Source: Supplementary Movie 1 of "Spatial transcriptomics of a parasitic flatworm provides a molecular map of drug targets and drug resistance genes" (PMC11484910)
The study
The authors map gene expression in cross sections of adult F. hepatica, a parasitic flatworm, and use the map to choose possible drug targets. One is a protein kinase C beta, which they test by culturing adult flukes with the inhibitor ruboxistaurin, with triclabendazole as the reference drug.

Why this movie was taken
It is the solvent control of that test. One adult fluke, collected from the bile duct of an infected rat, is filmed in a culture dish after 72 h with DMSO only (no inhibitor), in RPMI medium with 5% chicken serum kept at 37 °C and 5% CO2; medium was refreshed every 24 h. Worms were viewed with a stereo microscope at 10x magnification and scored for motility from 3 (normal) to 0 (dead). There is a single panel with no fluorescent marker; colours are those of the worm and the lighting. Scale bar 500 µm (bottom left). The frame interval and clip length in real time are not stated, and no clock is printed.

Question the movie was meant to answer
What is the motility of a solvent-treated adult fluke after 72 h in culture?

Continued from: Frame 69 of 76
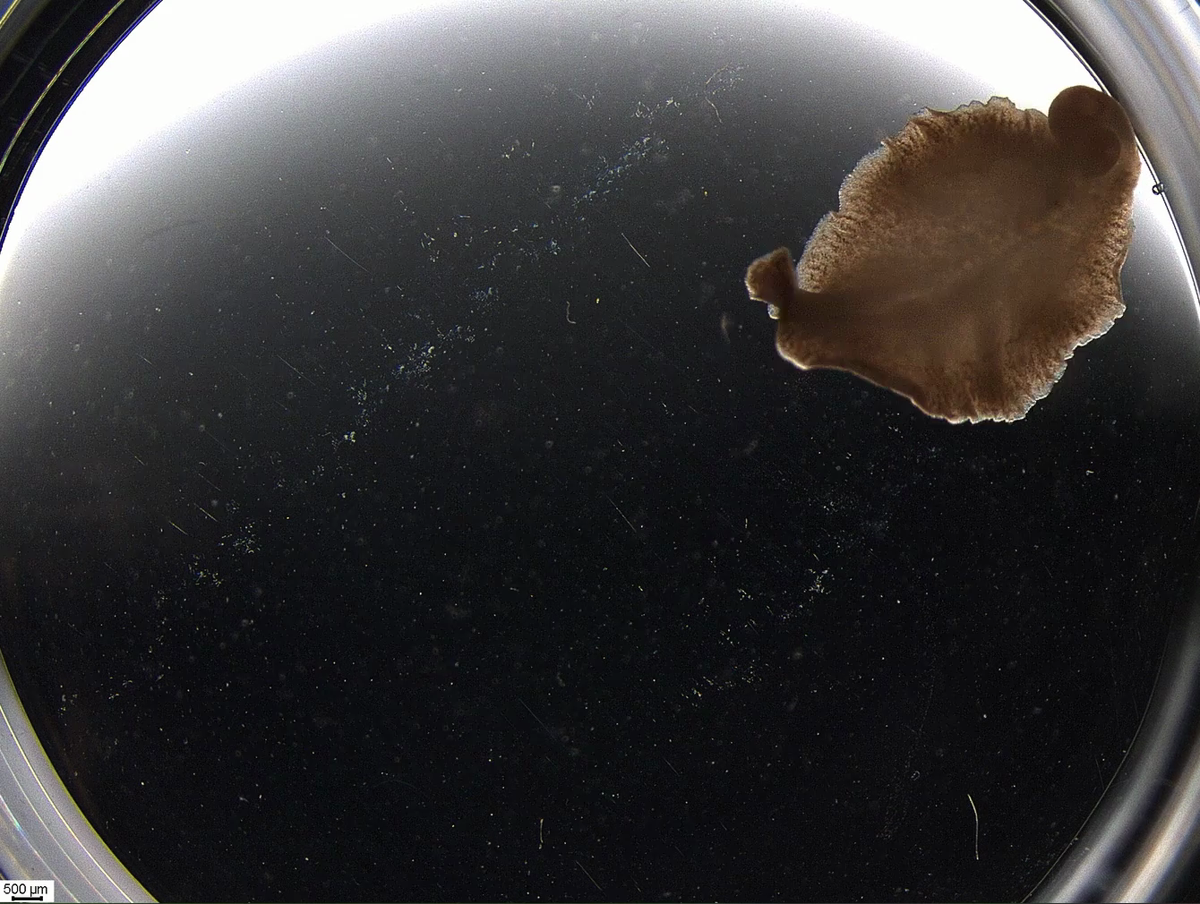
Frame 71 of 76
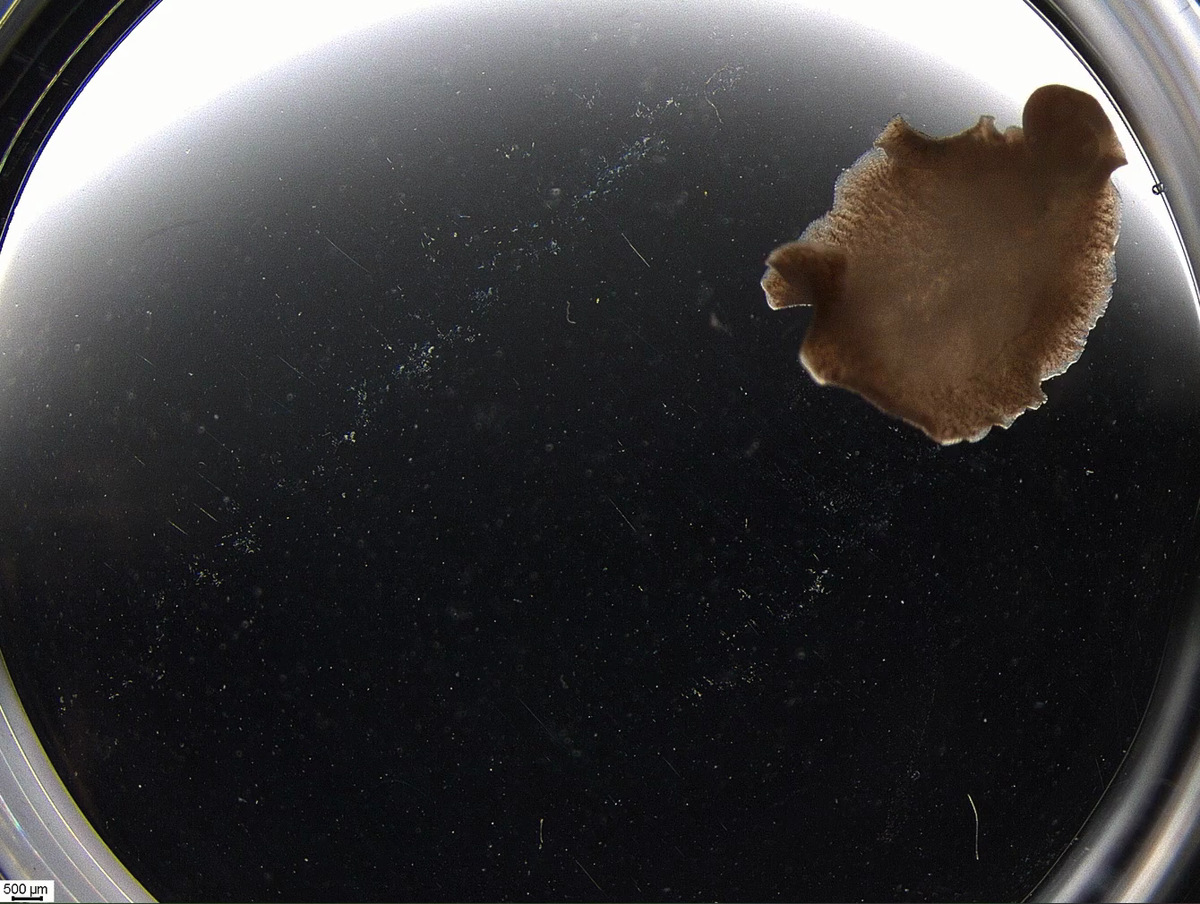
The fluke ends its elongation and shortens again, pulling in the tail as its body becomes rounder. The first step continues the narrowing and lengthening, with the outermost part of the rounded rear border moving slightly inward. In the second, the tail base withdraws by roughly 0.5 mm while that border bulges back out by roughly 0.6 mm, and the worm's extent along the tail drops by about 1 mm, the largest single change of outline so far. Longitudinal muscle has probably taken over from transverse squeezing, pushing the soft tissue sideways. The mid-body strands fade, as expected if tension along them drops.

The lobe's thin neck widens into a flap lying partly over the body, supporting a twisted or folded tip rather than a constriction.

Behind the head, the recently opened flank curls again, first smoothing and then sinking into a concave edge between two points. The cone retracts into a darker knob and shifts roughly 0.4 mm along the wall, while a pointed projection reappears on its wall side, more likely a recurring tegument fold or sucker rim than damage.

Such a quick switch from elongation to shortening fits preserved motility in DMSO.

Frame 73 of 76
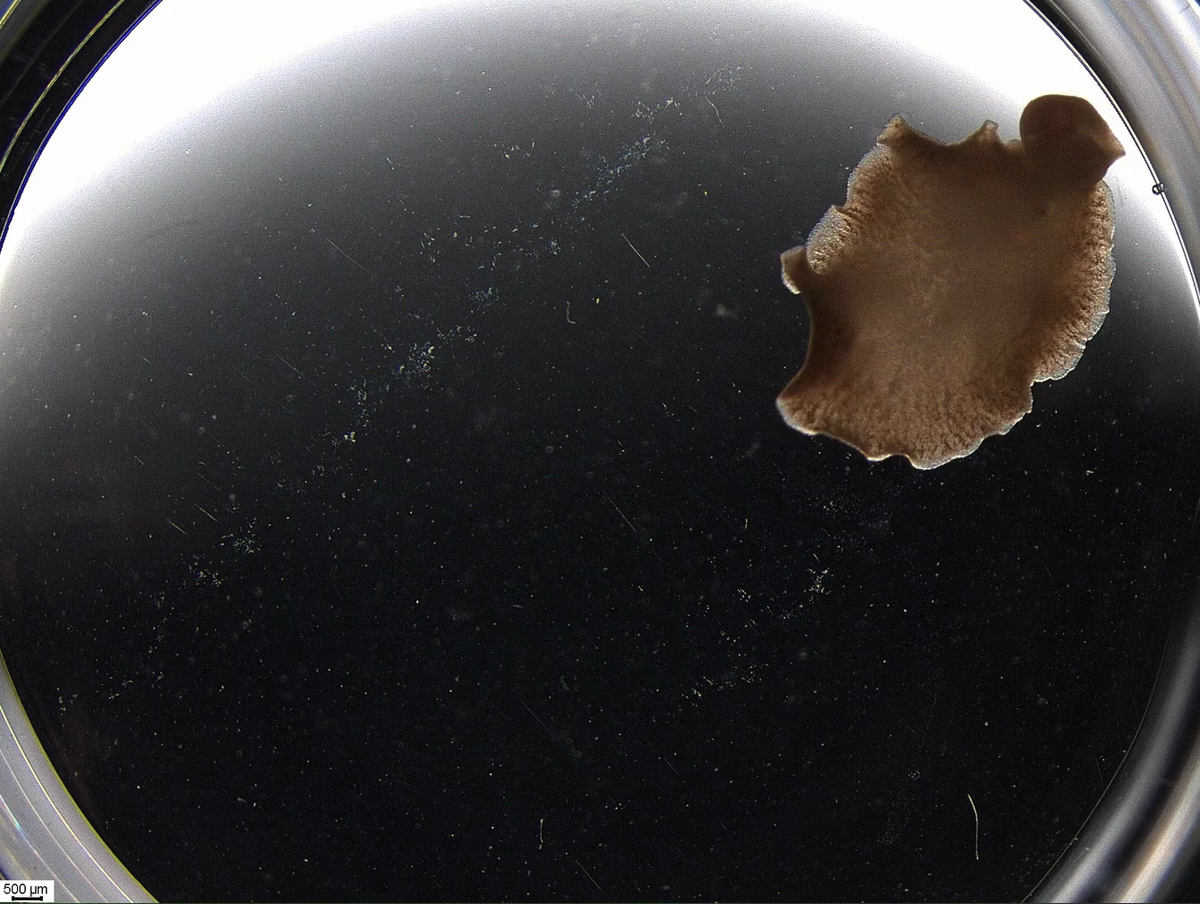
The fluke continues the shortening of its tail and spreads the rest of its rear outward. After one apparently repeated frame, everything changes in a single step. The tail lobe shrinks to a small tab, drawn in by roughly 0.3 mm, while the opposite rear corner pushes out by roughly 0.8 mm. Muscle probably shortens on the tail side, and nearly incompressible tissue is displaced toward the relaxing corner.

The dark, smooth rim along the rear unrolls into scalloped border with radiating granular tissue, as expected if its curling muscle relaxes. The edge between corner and tab instead sinks into a long, dark, concave fold. Pale flank margin, now with a small notch, appears where the flap had covered it and seems to overlap the tab, so the flap has probably slipped or rolled under the body.

The head remains a dark knob and draws back by roughly 0.2 mm. Opposite changes along neighbouring edges again indicate regional control and good motility in DMSO.

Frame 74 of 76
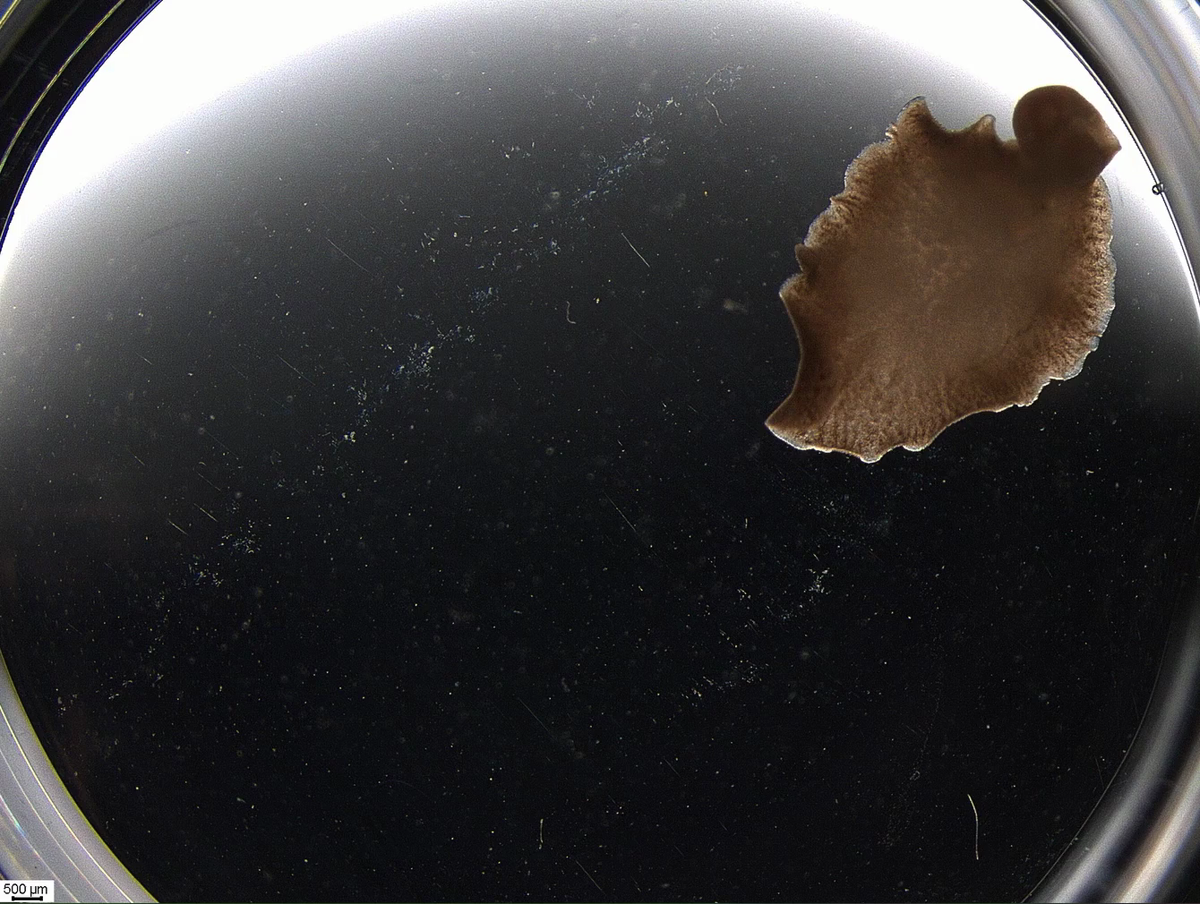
The fluke switches back from shortening to lengthening, this time drawing its rear out toward the corner that had just bulged. That corner extends by roughly 0.4 mm into a point, while the rear border on its wall side pulls in from a broad curve to a concave slope. Circular or diagonal muscle probably squeezes this region so that the soft tissue is pushed toward the corner. Pale branching strands show more clearly in mid-body, consistent with thinning.

The overlap beside the tail tab opens almost completely, leaving ruffled flank continuous with the rear edge except for a small, dark, puckered notch. This supports folding rather than tissue damage there. The long dark fold between tab and corner persists, so its muscle probably stays shortened.

The head, still a retracted knob, shifts roughly 0.25 mm along the wall, and the tip of the far flank moves forward by roughly 0.4 mm. Elongation along a new line shows that the worm can vary its posture, as expected of good motility in DMSO.

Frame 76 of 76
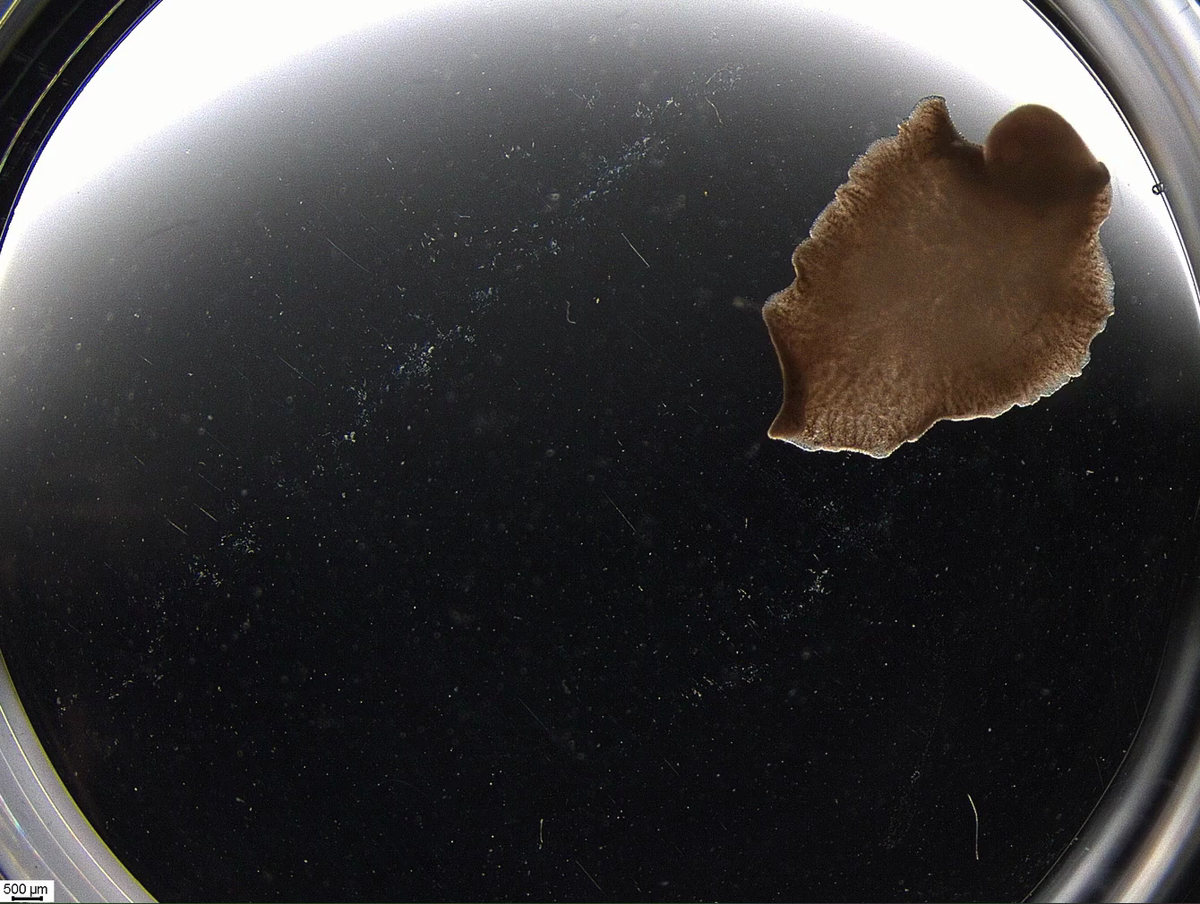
The fluke finishes by drawing its head back into the shoulders while relaxing several folded edges. After one repeated frame, the knob retreats by roughly 0.5 mm and broadens into a dark dome with almost no neck, as strong longitudinal contraction of the forebody would produce. Mid-body strands fade, consistent with tissue thickening behind it or tilting out of focus. The projection on the head's wall side becomes a small rounded lump, so it is changeable soft tissue rather than fixed damage.

Behind the head, the curled flank partly reopens into scalloped border, leaving a dark cleft beside the dome. The former tail tab blunts and moves outward, its notch becomes shallower, and the long rear fold narrows and straightens, so muscle there is probably starting to relax.

Across the movie, both ends and most margins move repeatedly and reversibly. This fits a score near 3 after 72 h in DMSO, although one worm and an unknown frame interval leave normal speed unproven.

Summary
An adult fluke moves by squeezing soft, nearly incompressible tissue with layered body-wall muscle. In flukes generally, circular fibres lengthen the body, longitudinal fibres shorten it, and nerves coordinate them. No clock is printed, so times are frame numbers.

After 72 h in DMSO, this worm unfolds and refolds its margin (frames 1–10), then shifts the fold around its body (10–26). It swings its head sideways around the ventral sucker by frame 33. The rear narrows into a leaf-like tail (38), withdraws it (41) and spreads as the head becomes a knob (46). The head re-extends (50) and the rear stretches (53), then pulls in and curls (57). The body advances slightly (57–64), re-forms a tail (69) and shortens again (71–73). A brief new elongation (74) precedes deep head retraction (76).

Opposite changes in different regions suggest local muscle control, probably by nerve cords. The worm changes shape far more than it travels: its middle stays within an area about 1 mm across.

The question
The solvent-treated fluke is clearly motile after 72 h. The authors' caption scores it 3, and the movie agrees. Only 46 of the 76 frames are new pictures; the rest are repeats, so apparent pauses are not rest. The outline changes at all 45 steps between new pictures, by about 10% of the body's area on average and never less than 4%. In the companion movie of a worm scored dead after ruboxistaurin, the same measure stays below 1%.

In a related study of the same assay, score 1 means minimal, sporadic movement and 0 means none even when prodded [PMC7779637]. This worm exceeds both. The strongest evidence is head bending (26–33), tail formation and withdrawal (33–41), head retraction and re-extension (41–50), and repeated rear stretching and shortening (50–76). Normal speed, and so 3 against a mild reduction to 2, cannot be confirmed without the interval between pictures. One worm with no earlier recording shows tolerance of DMSO and culture, but says nothing directly about protein kinase C beta.

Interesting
1. The suckers slide together along the dish wall by 0.2–0.3 mm (26, 41, 69), suggesting that the ventral sucker is not firmly anchored. Confidence is moderate: tilt could mimic part of this. Imaging from below, on plastic versus bile-duct tissue or in a narrow channel, would test whether grip limits travel.

2. The head stays beside the wall through many contractions, which could reflect contact-seeking behaviour suited to a duct. Confidence is low, because weak traction, chance or the lighting could also hold it there. Tracking worms released at the dish centre under even and reversed lighting would separate these.

3. Beneath the quick reversals the worm slowly changes posture: its projected area falls from about 23 mm² (6) to 17 mm² (30) as its edges fold over, then rises to 25 mm² (53) as they open. This could be slow muscle tone separate from fast bending. Confidence is low, since one cycle may be chance and area mixes folding with thickness. Longer recordings from the side and above, at a known interval, would test for a slow rhythm.

